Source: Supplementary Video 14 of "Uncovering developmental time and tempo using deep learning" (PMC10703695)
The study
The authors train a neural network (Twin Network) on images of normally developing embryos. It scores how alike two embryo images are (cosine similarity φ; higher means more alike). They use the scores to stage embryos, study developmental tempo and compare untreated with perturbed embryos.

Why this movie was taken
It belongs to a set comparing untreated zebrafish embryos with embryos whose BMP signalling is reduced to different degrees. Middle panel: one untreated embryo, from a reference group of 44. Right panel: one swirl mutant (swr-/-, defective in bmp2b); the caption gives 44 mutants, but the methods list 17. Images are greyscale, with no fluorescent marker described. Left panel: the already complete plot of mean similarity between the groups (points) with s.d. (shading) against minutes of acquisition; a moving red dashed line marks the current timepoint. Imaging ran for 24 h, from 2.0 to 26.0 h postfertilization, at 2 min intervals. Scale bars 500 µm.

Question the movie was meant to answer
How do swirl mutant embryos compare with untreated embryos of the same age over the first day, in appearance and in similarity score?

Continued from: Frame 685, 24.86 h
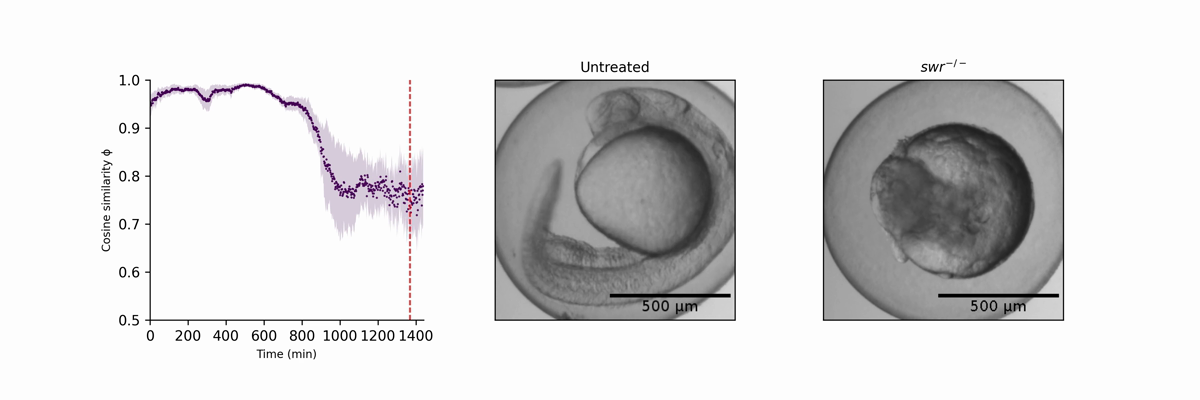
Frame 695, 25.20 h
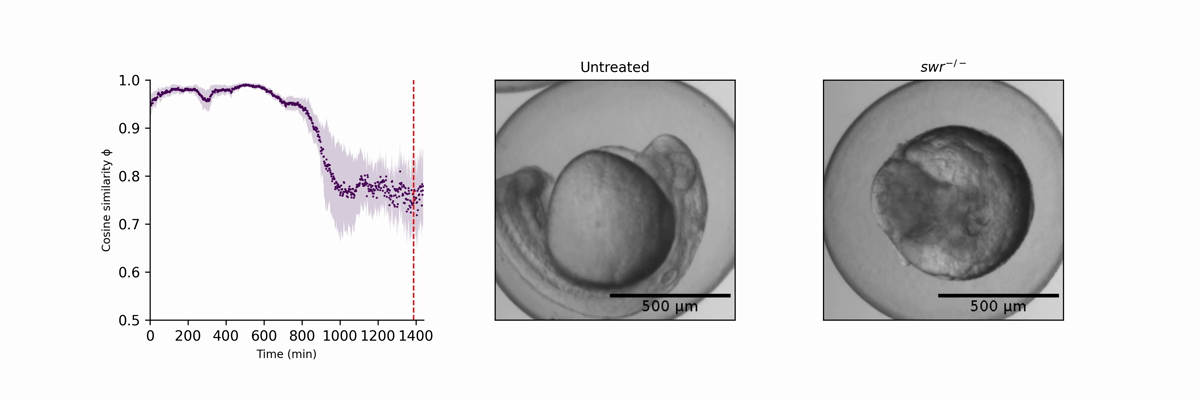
The untreated embryo keeps spinning around its yolk, and now its tail also bends sideways across the body. By 24.93 h the tail crosses the yolk's near face, a sideways bend as expected from coiling, in which muscle on one side of the trunk contracts. Over the next few minutes the head swings a quarter turn and then to the opposite side of the yolk, with the tail clear of it, yet by 25.10 h nearly the same tail-over-yolk pose is back. By 25.20 h the head lies on the opposite side again. Head-to-tail order never reverses, so roughly the same flank faces us. The recurring pose suggests that body shape and the chorion favour certain resting positions, with contractions knocking the embryo between them.

Two small dense spots in the ear vesicle at 24.93 and 25.10 h are probably otoliths, which strengthens that identification and shows sensory differentiation advancing.

The swirl embryo does not visibly change: its yolk stays intact, with no body movement or recognizable ear; ear-forming tissue is reported to be severely reduced or absent in swirl mutants (PMC2629815). Mean similarity remains near 0.75.

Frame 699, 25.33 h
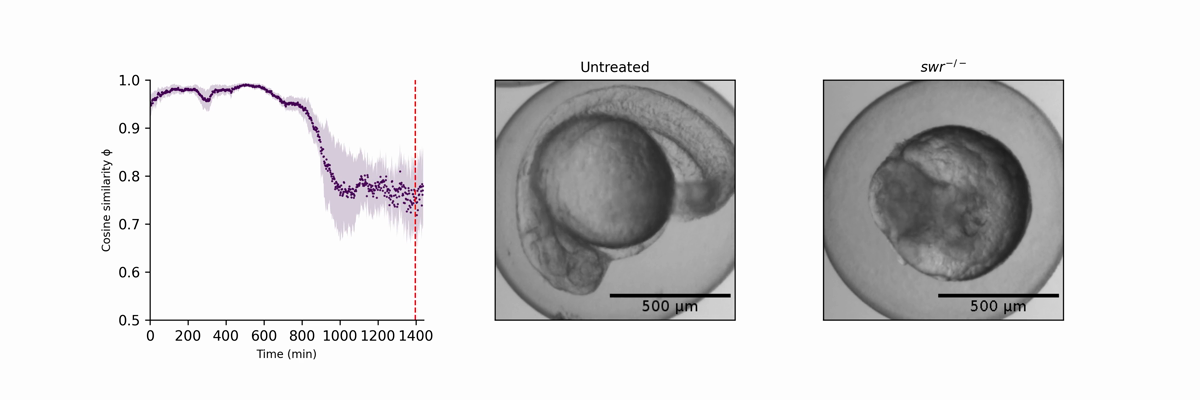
The untreated embryo makes one large turn and then mainly repositions its tail. Between 25.20 and 25.23 h, its head moves about half a turn around the yolk while the head-to-tail sense stays the same. This fits another spin that keeps roughly the same flank facing us. The head then stays nearly in place to 25.33 h, while the tail changes from reaching under the yolk toward the head to folding tightly beside it. Tail bending can therefore occur with little whole-body rotation. Contraction of posterior trunk and tail muscle probably drives this, with the chorion holding the bend; the blurred tip suggests part of the tail leaves the focal plane.

The yolk also rounds from a flatter-sided outline, consistent with a soft yolk yielding to changing body pressure, although slight rolling could contribute. The clear, probably pericardial, space persists.

The swirl embryo remains compact, intact and without visible body movement. Mean similarity stays near 0.75, with pose-related scatter likely.

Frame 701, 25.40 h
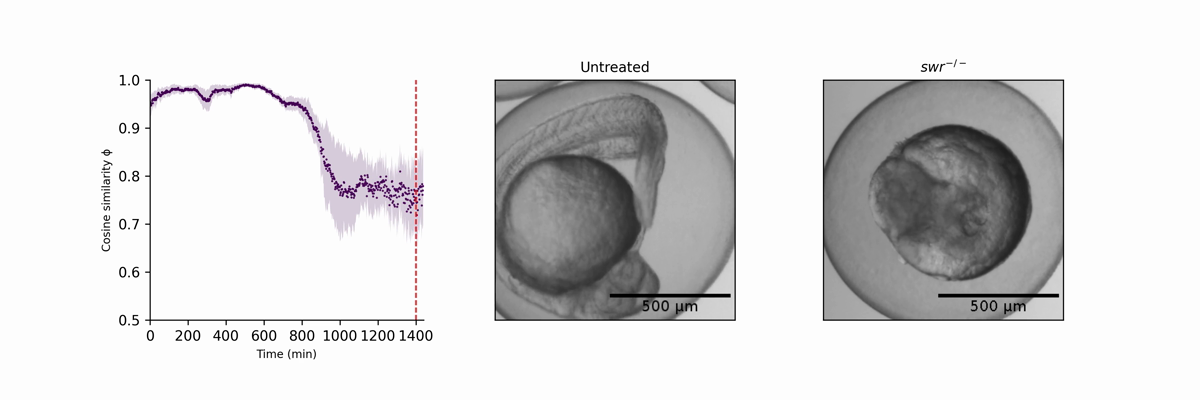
The untreated embryo spins again around its yolk and unfolds its tail, then rests. In one two-minute step, its head moves partway around the yolk, with the head-to-tail sense unchanged, so roughly the same flank probably still faces us. By 25.36 h the tail that had been folded tightly beside the yolk reaches down to the head as a straight, tapering rod, and it stays there to 25.40 h. The tight fold was therefore reversible, and the blurred part was hidden out of focus.

The body now turns sharply where trunk meets tail. The tail crosses over the end of the yolk extension and looks narrow, as if partly edge-on, so the bend probably includes a sideways or twisting component. One-sided muscle contraction probably started this turn, with the chorion holding the resulting bend. Chevron-shaped somites are sharp along the trunk, marking the muscle segments available to do this.

The swirl embryo does not visibly change, and mean similarity stays near 0.75.

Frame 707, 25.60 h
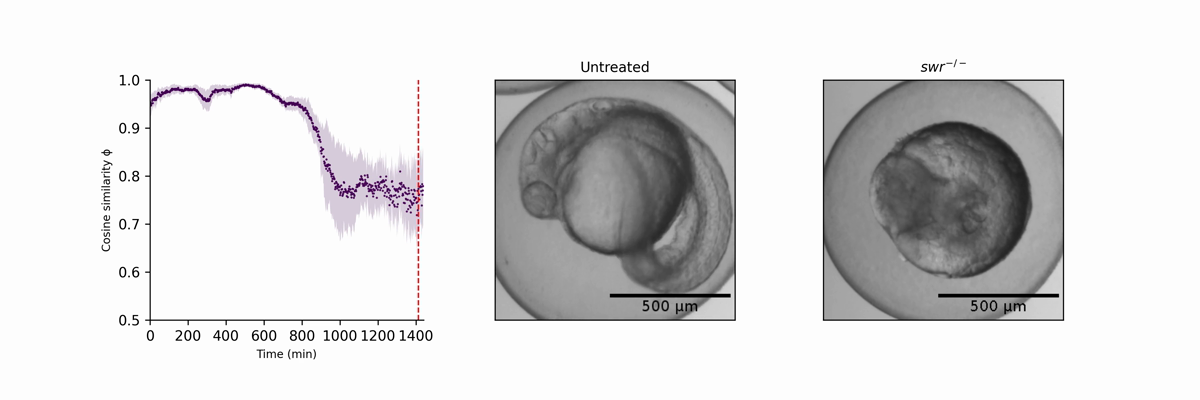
The untreated embryo spins around its yolk while holding its coiled shape, then rolls and bends its tail anew. From 25.40 to 25.50 h its head moves through roughly a third of a turn, yet the straightened tail keeps pointing toward it across a small gap, so the body turns largely as a unit. By 25.60 h the head has moved about another third. The simplest path is head-first in every step, although two-minute sampling could hide reversals.

The tail now curls under the yolk, and faint lines across the yolk suggest that it continues over or behind it. The sharper views of the brain folds and prominent eye suggest a slight roll as well. Bursts of trunk muscle contraction probably drive these turns, with the chorion giving the body something to push against. The ear vesicle again contains small dense spots, supporting the otolith reading.

The swirl embryo does not visibly change, and mean similarity stays near 0.75.

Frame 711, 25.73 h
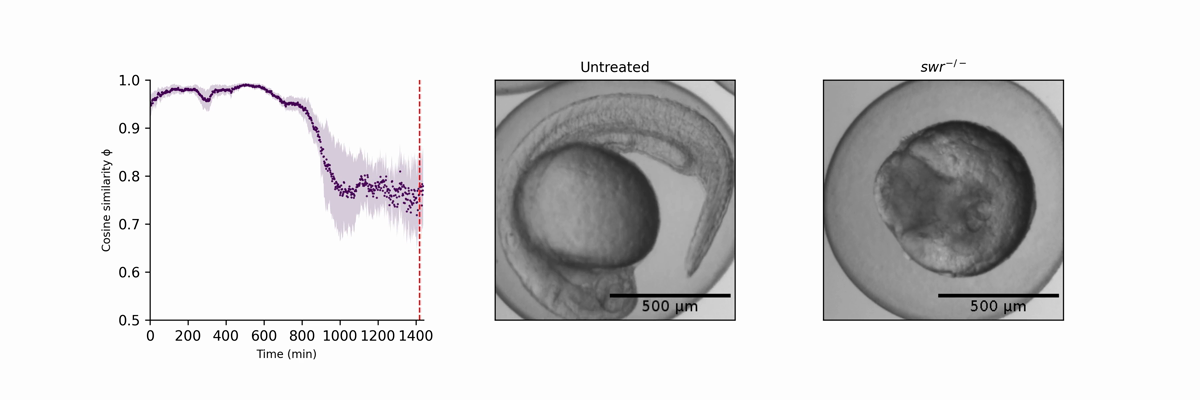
The untreated embryo keeps turning head-first and brings its tail out from across the yolk. Its head moves about a quarter turn around the yolk in two steps, with head-to-tail order unchanged, so this supports the head-first path suggested before. By 25.63 h the tail lies back beneath the yolk toward the head, bent sharply just behind the yolk extension. The faint lines over the yolk are gone, which supports the reading that the tail had passed over or behind it. By 25.73 h the tail has opened away from the yolk and hangs free as a tapering rod, sharp to its tip and therefore mostly in the focal plane.

Trunk and tail muscle bursts probably drove both the turn and the unfolding, although elastic recoil may have helped straighten the tail. The yolk changes outline again, as expected if it yields to body pressure, but rolling could contribute.

The swirl embryo drifts slightly without changing shape, and mean similarity stays near 0.75.

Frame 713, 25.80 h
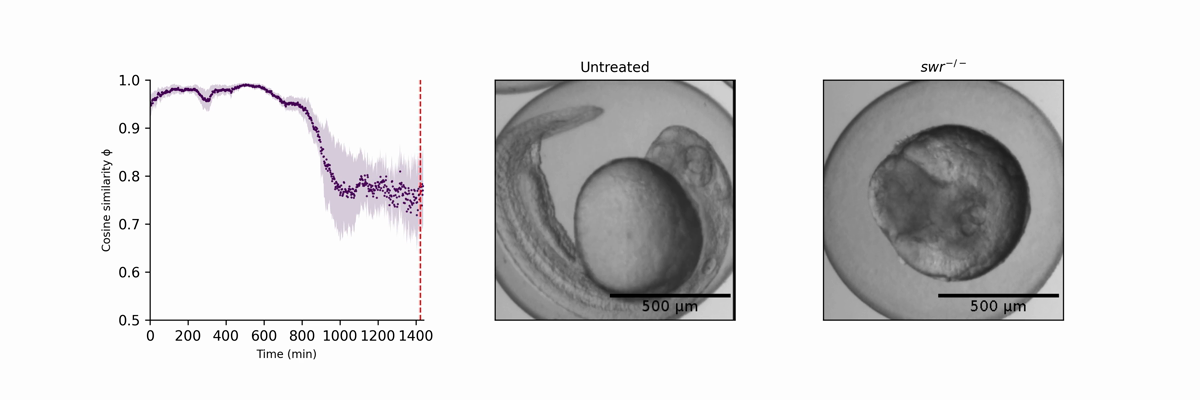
The untreated embryo makes another large head-first spin and then rests. Between 25.73 and 25.77 h its head moves roughly a third of a turn around the yolk, with head-to-tail order unchanged, and the pose holds to 25.80 h. The tail remains straight and tapering, bent behind the yolk extension, and its tip stays a similar distance from the head. The body therefore turned largely as a unit, with its coil kept, as in some earlier turns. Trunk muscle bursts pushing against the chorion probably power this; contractions within the two-minute gap remain unseen.

The notch between yolk ball and yolk extension deepens, probably because the flexible trunk changes its bend around a soft yolk. A fainter round outline beside the lensed eye could be the opposite eye or part of the forebrain, so a slight roll is possible. The ear vesicle again holds a small dense spot, consistent with an otolith.

The swirl embryo only drifts slightly, without changing shape, and mean similarity stays near 0.75.

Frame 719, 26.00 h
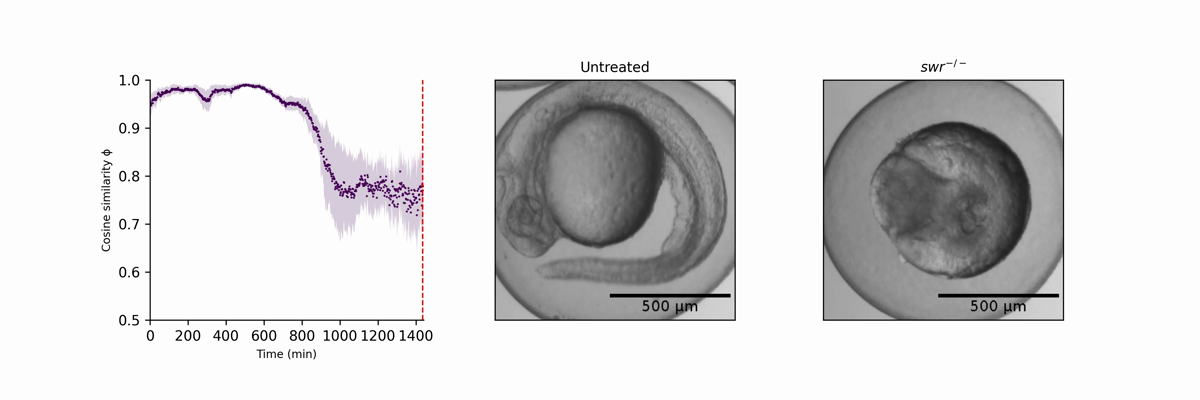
The untreated embryo flips through about half a turn three times, and by 26.0 h it is back in nearly its 25.87 h pose, which supports favoured resting positions inside the chorion. Head-to-tail order never reverses, but half-turns could go either way, so the head-first path I favoured can't be tested here. At 25.90 h it has also rolled: the near eye moves to the edge of the head, brain cavities come into view and the trunk blurs. Trunk muscle bursts therefore probably twist the body as well as spin it.

That roll shows a thin, clear rim around the tail, probably the median fin fold. In other zebrafish work, even mild BMP loss removes its ventral part.

The swirl embryo stays compact, intact and motionless, with no recognizable tail, fin or ear. Group similarity ends near 0.77, down from 0.99: alike through most of gastrulation, the groups diverge during somite stages and stay apart, with poses adding scatter.

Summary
A zebrafish embryo first divides its cytoplasm, then spreads cells over the yolk, and uses a BMP gradient, known from other work, to assign ventral and posterior fates during gastrulation. Both embryos cleave at 2 h, dome by about 5 h and carry epiboly forward through 8 h, so these steps do not visibly require Bmp2b. The mutant trails by roughly half an hour from the start, probably because it was fertilized later.

From 10.5 h the untreated embryo builds a local body axis, with somites from about 12.3 h. Its tail lifts off and a yolk extension forms by 19 h; frequent, probably muscle-driven changes of pose begin at about 20.4 h, and eye and ear follow.

The swirl embryo becomes egg-shaped at 11.5 h, a teardrop at 13 h and a pear of about 1 mm at 14.5 h. By 17 h its yolk has rounded up and segmented tissue is gathered at one pole, probably because dorsalized mesoderm encircled and squeezed the yolk, then slipped. A short finger with a vesicle, probably the tail, shrinks away. The embryo then compacts and stays intact and nearly motionless to 26 h.

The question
The movie answers this partly. The groups look alike early, with mean similarity about 0.95 at 2 h and 0.99 near 10.5 h. This pair differs from about 11 h and unmistakably at 14.5 h, when the mean is still near 0.95. The mean then drops to about 0.77 by 18.7 h and stays low. The 2.0, 14.5, 24.33 and 26.0 h frames show the anatomical contrast.

The curve supports a group difference, but one embryo per group cannot show typical anatomy. A companion movie of a strongly BMP-inhibited (C5) embryo shows the same egg, teardrop and one-pole sequence, somewhat earlier, and its group also ends near 0.77. An Shh-inhibited group scored against untreated embryos falls only to about 0.91, so changing poses in the untreated group probably do not explain most of the drop. There is still no untreated-versus-untreated curve here, and BMP signalling itself is not visible.

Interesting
1. The swirl embryo elongates, then shortens with its yolk intact, although swirl mutants are reported to lyse near 16 h (PMC2629815). A mesodermal ring may slip off rather than rupture the yolk. I am confident of the shape change, but not of the ring. Light-sheet imaging of membranes and a paraxial mesoderm reporter, with laser cuts and dechorionation, would test it.

2. Similarity stays high after this pair diverges, then falls as its s.d. widens. Mutants may deform at different times or in different ways, or the score may underweight early shape changes. The C5 example shows the same lag, which favours the second; its cause is uncertain. Individual score curves, aligned to each mutant's yolk rounding and compared with untreated pairs, would separate these.

3. The untreated embryo jumps between recurring poses while the mutant stays still. Trunk contractions probably drive the jumps and the chorion favours certain poses. I am fairly confident of the first, less of the second. Fast imaging with and without the chorion, plus motor-neuron and muscle calcium imaging, would test both and locate the mutant's failure.

